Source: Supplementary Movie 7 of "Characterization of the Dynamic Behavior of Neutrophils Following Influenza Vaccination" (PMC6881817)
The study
The authors inject UV-inactivated influenza virus (UV-PR8) into the mouse footpad and use intravital two-photon microscopy to follow neutrophils in the draining popliteal lymph node of living, anaesthetised mice.

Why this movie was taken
It is a closer view of individual neutrophils near the subcapsular sinus, where resident macrophages sit. CFP-expressing neutrophils (light blue; donor probably the CK6/ECFP strain) were transferred into a CD11c-YFP mouse before vaccination. Green: CD11c+ cells (dendritic cells; the paper also gates lymph node macrophages as CD11c int/low). Red: UV-PR8 labelled with DiD dye. Dark blue: collagen by second harmonic generation. Single panel, 3D view over time. The printed clock runs from 0 to about 69 min; its zero is not stated to be vaccination. The text puts such recordings at about 5 to 7 h after vaccination. No scale bar is visible. White arrows mark neutrophils. The caption mentions a dashed line for the subcapsular sinus, but the frames show a solid white circle, which is not explained.

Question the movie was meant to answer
How do neutrophils move and distribute over time in this region, relative to the CD11c+ cells and the labelled virus?

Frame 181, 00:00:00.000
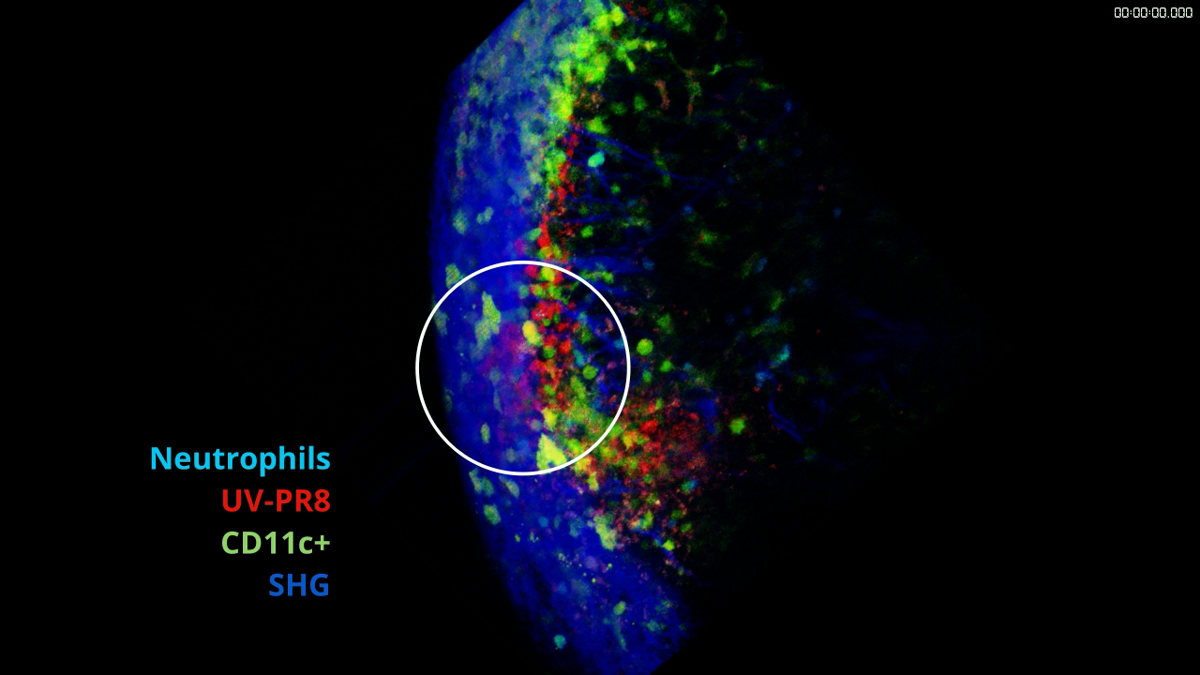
The draining lymph node filters what lymph carries in from the footpad. Lymph enters the subcapsular sinus, just beneath the collagen capsule, and resident macrophages there are known to capture viral particles and help start the inflammatory response. Neutrophils, recruited mainly from blood, can then crawl through the tissue, following chemoattractants and pausing at sites of damage or antigen. The movie asks how they move relative to the captured virus and the CD11c+ cells.

The node has already trapped its vaccine when the clock starts. DiD-labelled UV-PR8 lines the inner face of the capsule as a band of cell-sized clumps, as expected if sinus macrophages hold it, and a broader, more granular deposit reaches deeper. DiD follows the labelled lipid, so it cannot show whether virions are intact. CD11c+ cells crowd the same band, with others over the capsule and in the parenchyma; some overlap the virus signal, suggesting uptake or close contact, although depth projection could also superimpose separate cells. Collagen strands run inward from the capsule, probably part of the supporting framework.

CFP+ neutrophils are few and scattered, some just inside the virus-rich band and others deeper, with no obvious swarm. Only transferred neutrophils carry CFP, so unlabelled host neutrophils may also be present.

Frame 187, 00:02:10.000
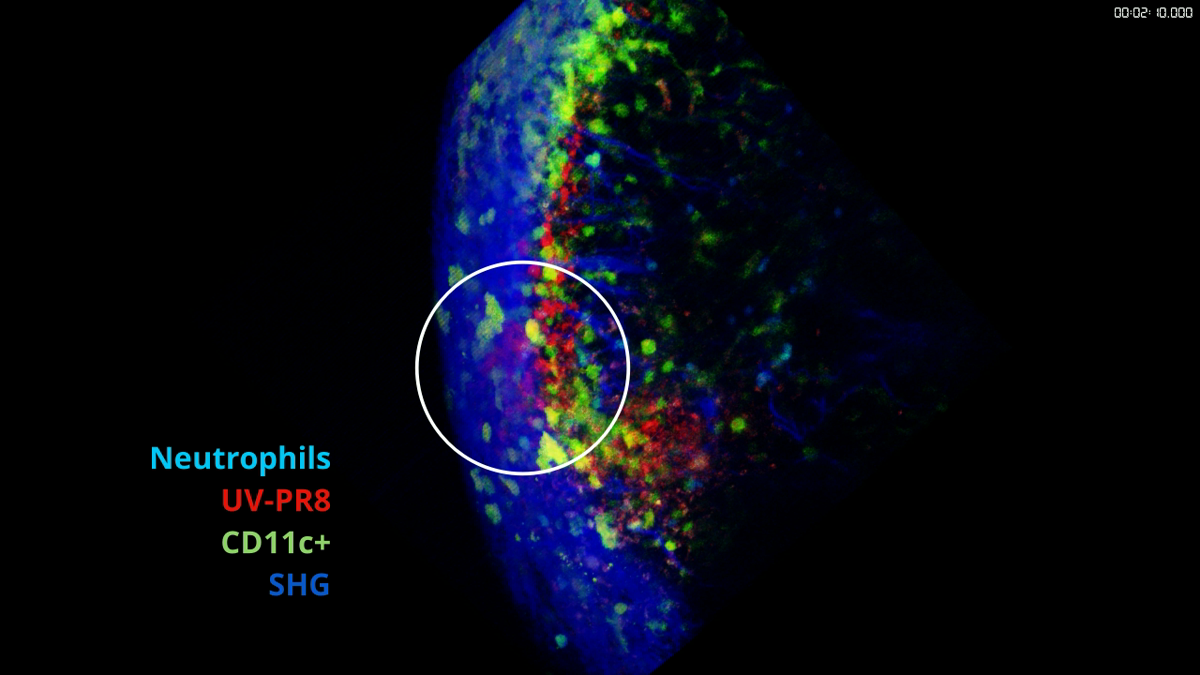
Over these two minutes the virus-holding cells stay put, while at least one neutrophil is active. The CFP+ cell just inside the upper virus band changes from a smooth oval to a more compact, irregular outline and shifts by roughly half a cell length toward the band. Its neighbours drift slightly the other way, so tissue movement does not explain the step. This fits a neutrophil remodelling its actin cortex and probing its surroundings rather than migrating fast, though rotation in the 3D view could also alter its outline. One step cannot show chemotaxis toward the virus.

The pair of deeper CFP+ neutrophils barely moves, so motility already appears uneven. Some faint CFP signal beside the circled virus band is clearer now, possibly a neutrophil moving into view, but it is too weak to call an arrival.

The virus deposits and most large CD11c+ cells keep their positions, consistent with antigen held by resident, slow-moving cells.

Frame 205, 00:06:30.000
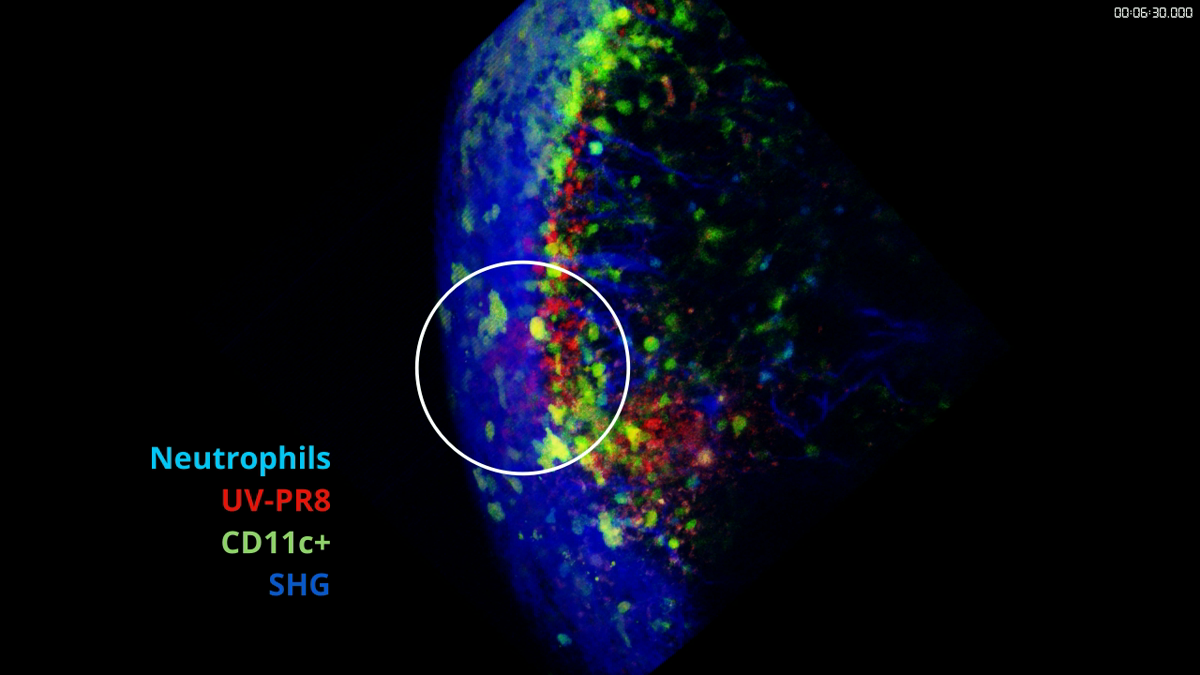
The neutrophil just inside the upper virus band goes through what looks like one slow extend-and-round-up cycle. Its irregular outline first lengthens, then contracts into a bright, compact body as it advances a little over half a cell length relative to nearby CD11c+ cells. A likely cause is protrusion driven by actin, followed by myosin contraction, although tilt in the volume could mimic some of this. The step runs along the band rather than into it, so the earlier shift toward the virus no longer suggests sustained attraction. Local crawling or patrolling fits better.

The deeper neutrophil pair moves only with the tissue drift, and the CFP signal beside the circled band stays weak, so there is still no swarm. Virus-laden cells and large CD11c+ cells also hold their places, as expected for resident cells retaining antigen. Deep collagen fibres appear clearer, most likely because the imaged depth shifted, since new matrix would not form in minutes.

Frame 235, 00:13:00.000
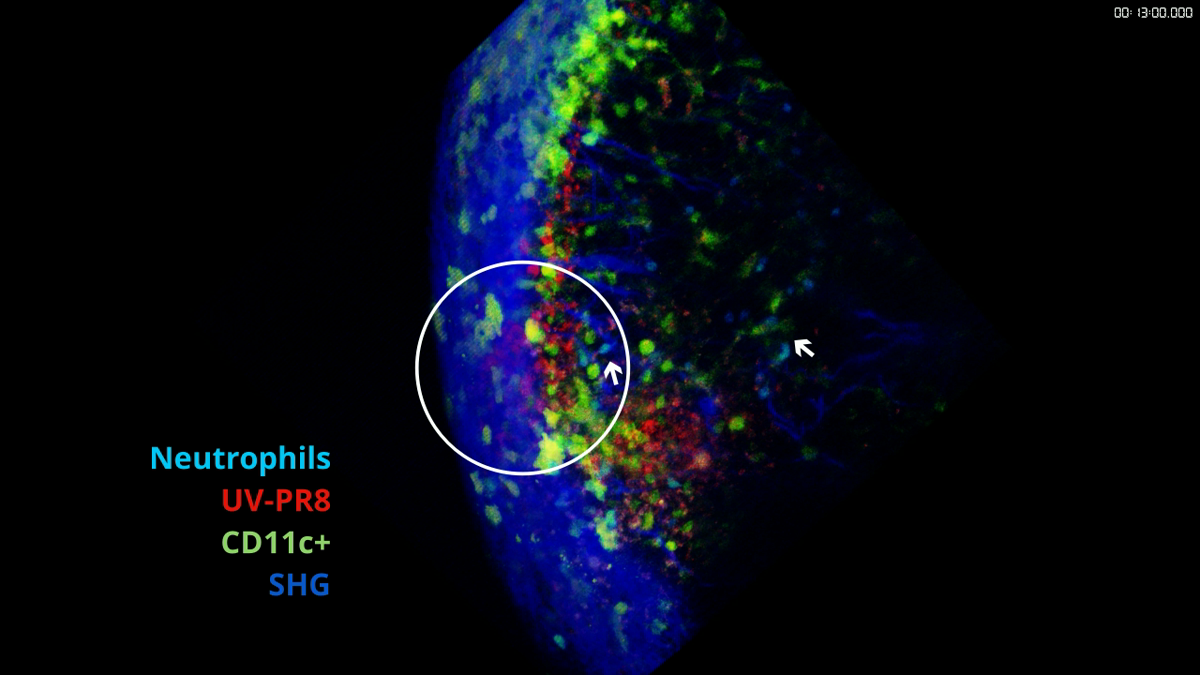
Neutrophils now crawl both near the virus band and deeper in the node, each within its own surroundings. Of the deeper pair, the marked neutrophil stays elongated and hardly moves, so an elongated shape alone does not mean migration; it may be adhering or confined by stroma. Its neighbour, however, separates into two CFP+ bodies, and one slides about one cell length along a deep collagen strand, probably using the fibre or the stroma around it as a track. Two overlapping neutrophils parting is the likely explanation.

The upper neutrophil lengthens, rounds up and flattens again as it advances less than one cell length along the band, against the tissue drift. Repeating the shape cycle favours slow actomyosin-driven crawling, without closing on the virus. Beyond the circled region, another neutrophil travels between one and two cell lengths through the tissue to the tip of a CD11c+ process, so not all motion is local probing.

Inside the circle, the faint CFP signal resolves into small elongated bodies among CD11c+ cells, and the authors mark one as a neutrophil. Virus-laden cells and large CD11c+ cells keep their places. There is no swarm, and contact with CD11c+ cells is unproven in this projection.

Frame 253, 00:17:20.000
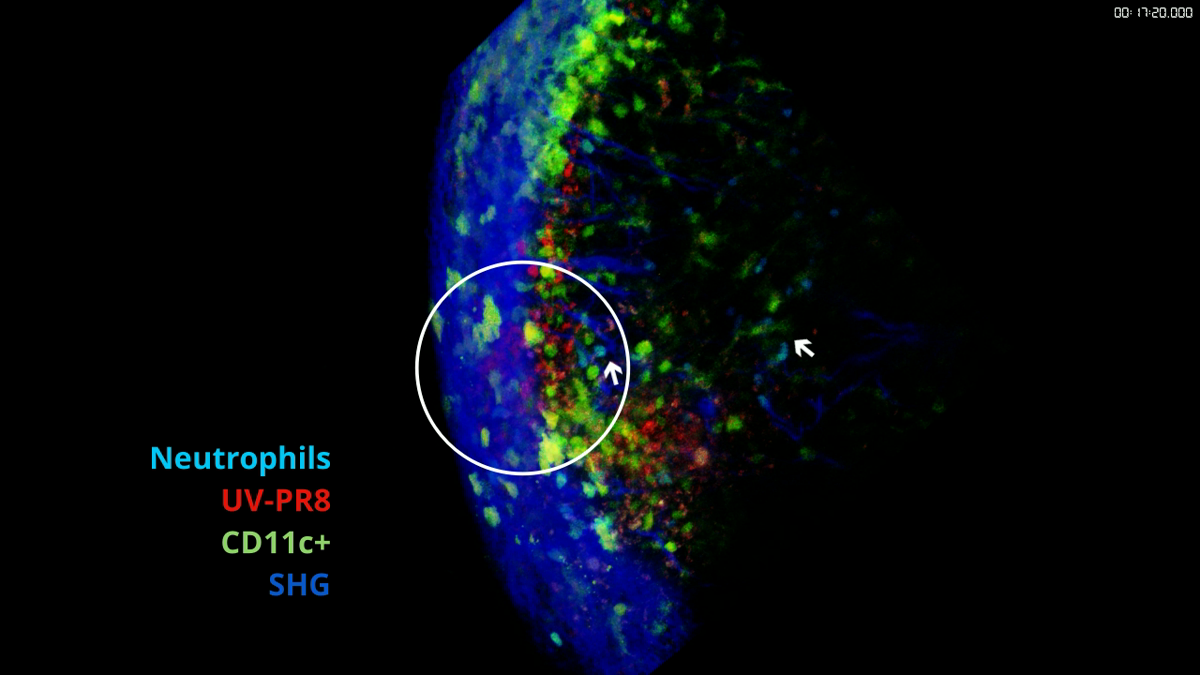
The two neutrophils beside the circled virus deposit stay at their posts and reshape. One is a slim, tilted cell nearer the virus, the other a rounder cell just deeper, which the authors mark; each moves only a fraction of a cell length relative to the CD11c+ cells beside them. They are probably extending and retracting protrusions while held by adhesion or local signals. A diffuse haze is lost across the whole field by 17 minutes while the collagen fibres keep their peak brightness and place, so the clearer view of these cells is partly an imaging change, not recruitment.

The upper neutrophil dims, rounds up and steps back about half a cell length, undoing part of its earlier advance, without entering the virus deposit. Such a reversal fits local patrolling better than a steady gradient. The deeper marked neutrophil remains elongated and almost stationary, whereas its former neighbour keeps sliding along the collagen strand by nearly another cell length.

Virus-laden cells and large CD11c+ cells hold their positions. Over these four minutes, proximity to virus has produced neither rapid directed migration nor a swarm.

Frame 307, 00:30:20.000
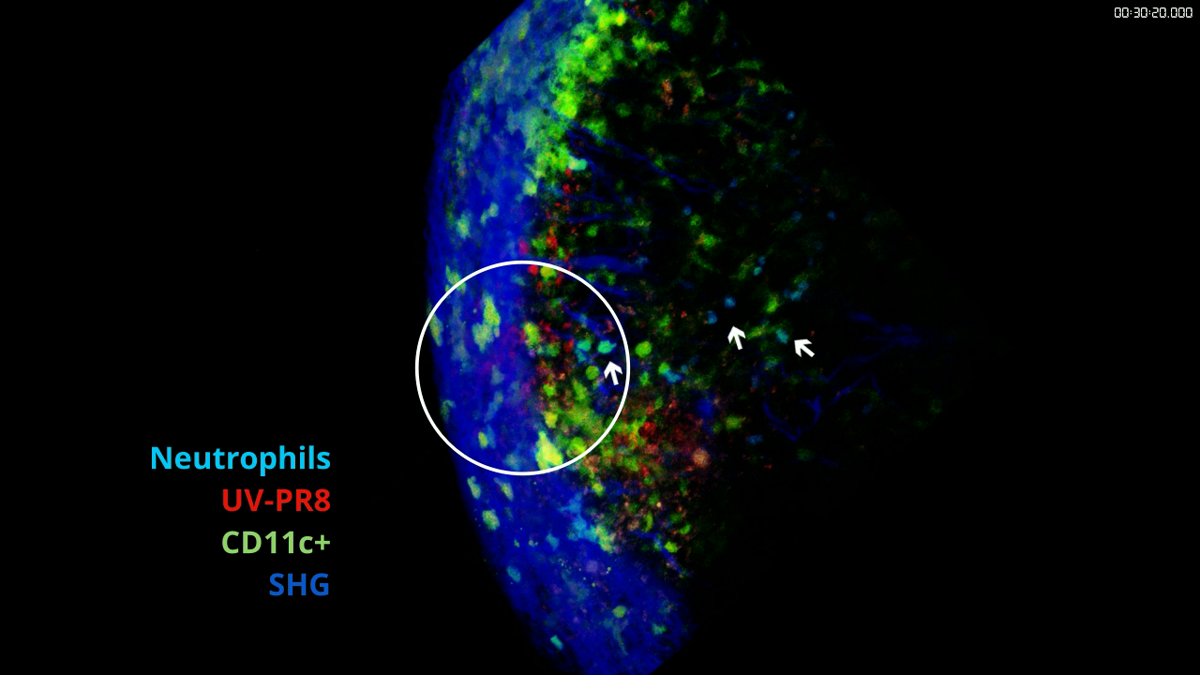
Neutrophils become more mobile over these 13 minutes, and two clear tracks now lead inward toward the margin. One CFP+ neutrophil lying beside a stationary CD11c+ cell at the edge of the circle squeezes past it and crawls about two cell lengths, most of it in the last four minutes, to reach the neutrophils already inside the band. A second comes into view at the edge of the deeper UV-PR8 deposit at about 20 minutes and crawls about two cell lengths to another CD11c+ cell. Local CD11c+ cells hardly move, so this is true migration, probably driven by actin at the front and myosin contraction behind.

Inside the circle, the rounder neutrophil shifts about one cell length onto its slim neighbour, and the newcomer then draws alongside. A local adhesive or chemoattractant cue could gather them, but so few cells are not a swarm.

The deeper marked neutrophil shortens and shifts by about one cell length, so its standstill was a pause rather than lasting confinement. Its former neighbour follows the collagen strand until it is lost. UV-PR8 signal keeps fading across the field, which cannot be read as clearance because DiD bleaching would look the same.

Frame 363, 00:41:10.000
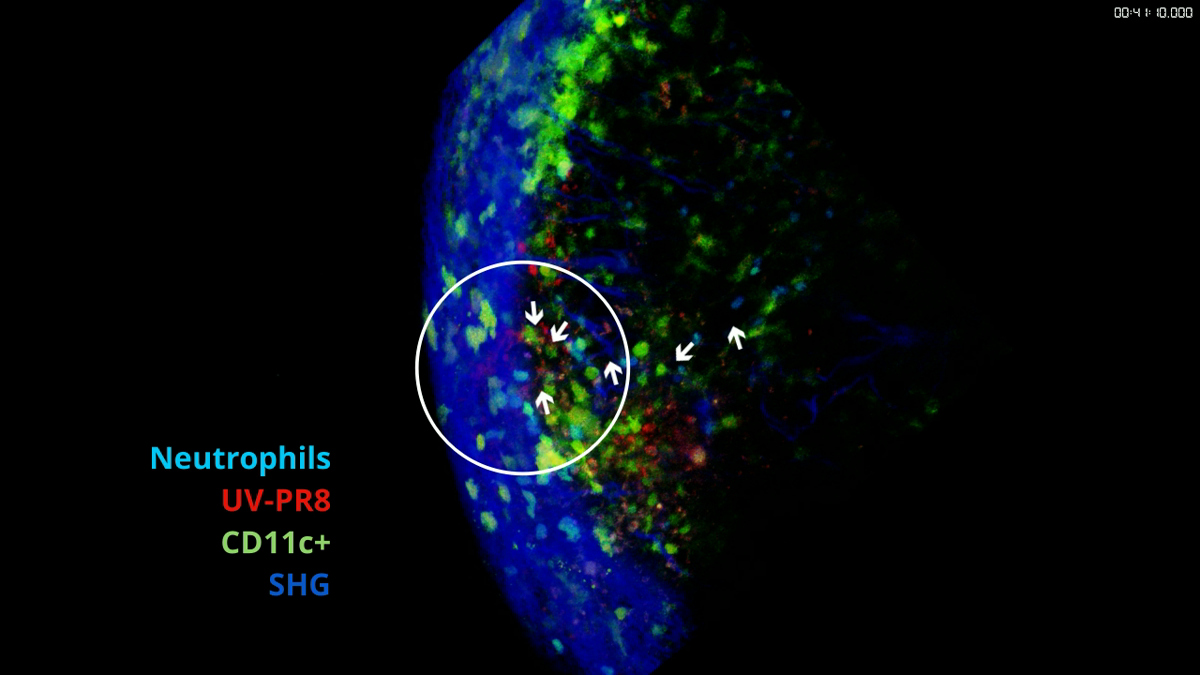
Neutrophils now reach the virus-holding margin from more than one side. A CFP+ neutrophil emerges beside the rounded CD11c+ cell at about 32 minutes, then crawls about one and a half cell lengths along the band and toward the capsule by 41 minutes, while nearby CD11c+ cells hold position. From about 37 minutes a second comes out from beside the large CD11c+ cluster lower on the margin and moves up toward the same spot, and CFP+ bodies on the capsule side, probably in or near the subcapsular sinus, stand close by. Chemoattractants from sinus macrophages could draw them, though nothing here reports a signal.

Deeper in the circle, the neutrophils that had come together touch or overlap, form one upright outline, then dim, which fits brief contact and reshaping. The neutrophil from the deeper virus deposit does not stop: it slips past its CD11c+ cell and crawls a further two to three cell lengths toward the circle.

Farther in, the marked neutrophil slides onto a CD11c+ process and dims, and another moves one to two cell lengths toward the margin. The group remains loose rather than a compact swarm, and most virus deposits stay in place as they fade.

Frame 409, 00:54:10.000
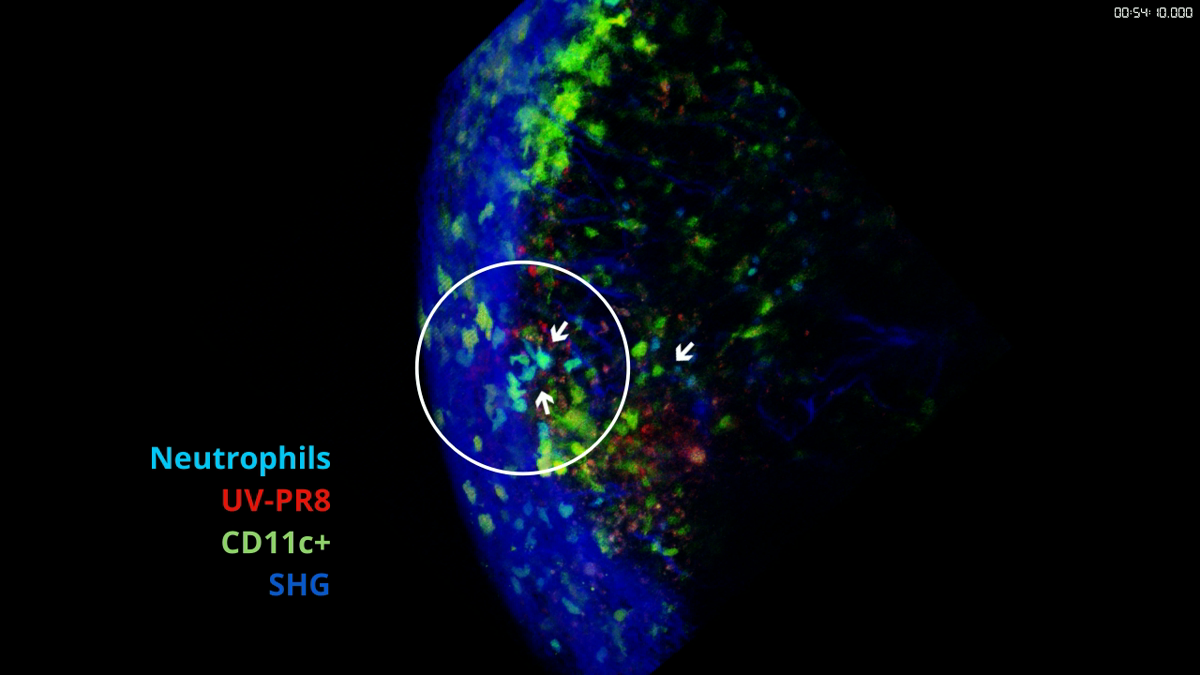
Neutrophils now gather into a cluster at the virus-holding margin, a change from the loose group seen before. Their CFP area there roughly doubles over the 13 minutes. By about 50 minutes at least half a dozen irregular cells form an open arc around a small patch of tissue, then they draw into a string along the capsule side of the virus deposit, touching or overlapping.

The recruits come from several directions. Two climb the margin one after the other from the large CD11c+ cluster below. Another arrives from above, skirts the capsule side and turns toward the group. From the parenchyma, the neutrophil that left the deeper virus deposit reaches the pair inside the circle, and one body continues toward the arc; the meeting means that identities could have been exchanged. Convergence of separately crawling cells is hard to explain by a shift in depth, and points to a shared local attractant.

In other tissues, clustering neutrophils attract more neutrophils with LTB4 after contact with necrotic cells (PMC7372224). A distressed sinus macrophage could be the trigger here, but no macrophage death is reported by these labels. One CFP+ body inside the arc overlaps a bright UV-PR8 spot at about 48 to 50 minutes, which could be uptake or superposition.

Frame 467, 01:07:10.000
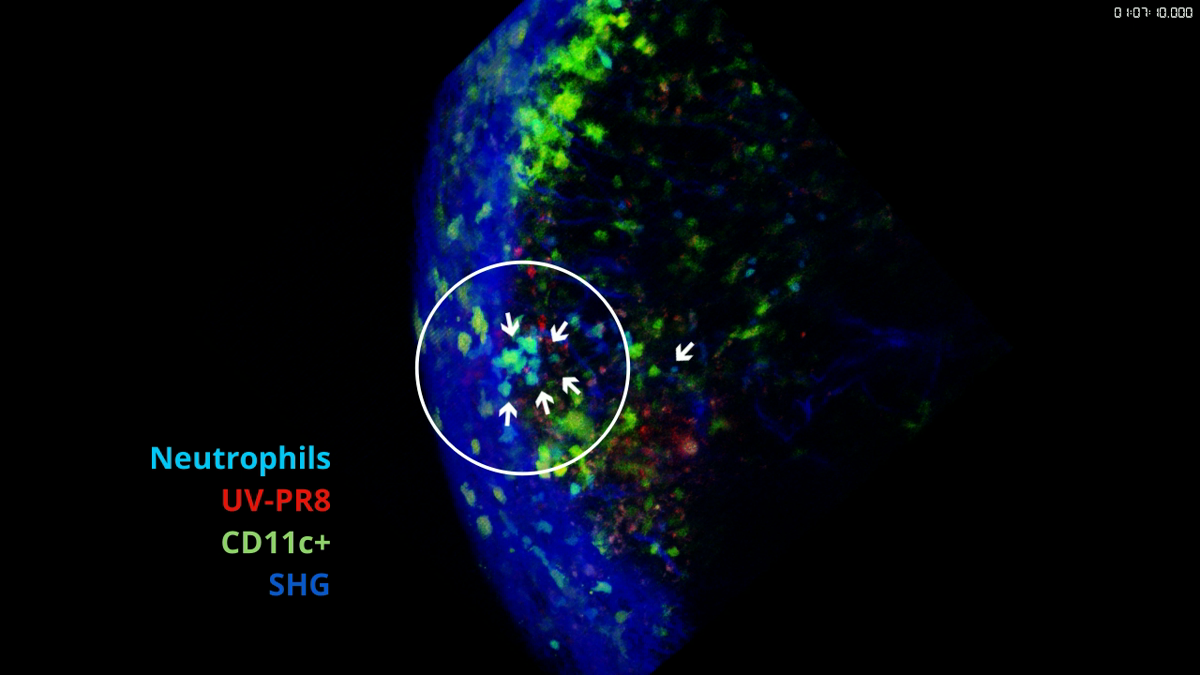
The neutrophils consolidate their loose string into a compact, persistent swarm at the virus-holding margin. The CFP+ bodies draw together while the lower part of the string thins out, and by about 63 minutes they form a broader, many-lobed group, which briefly opens around small gaps. CFP area at the site stays level, so the swarm has stopped growing much and is mainly rearranging. Recruits still join: the parenchymal-side cell merges by about 58 to 60 minutes, and the one that came round the capsule side is part of the group from about 61 minutes. A sustained local cue balanced by continued crawling would explain this; in other tissues LTB4 amplifies such clustering, and adhesion could help hold it.

A compact bright spot lies in the cluster at about 58 to 61 minutes, with signal in the UV-PR8 channel as well. Bright neutrophil cores alone give a similar CD11c-YFP excess, so it does not identify a macrophage or dendritic cell; virus or debris held in or over a neutrophil is possible, as is overlap.

Recruitment continues from the parenchyma, where another CFP+ cell rounds a stationary CD11c+ cell and crawls at least three cell lengths toward the swarm. A CFP+ cell beside the distant upper CD11c+ band shows that some neutrophils remain outside it.

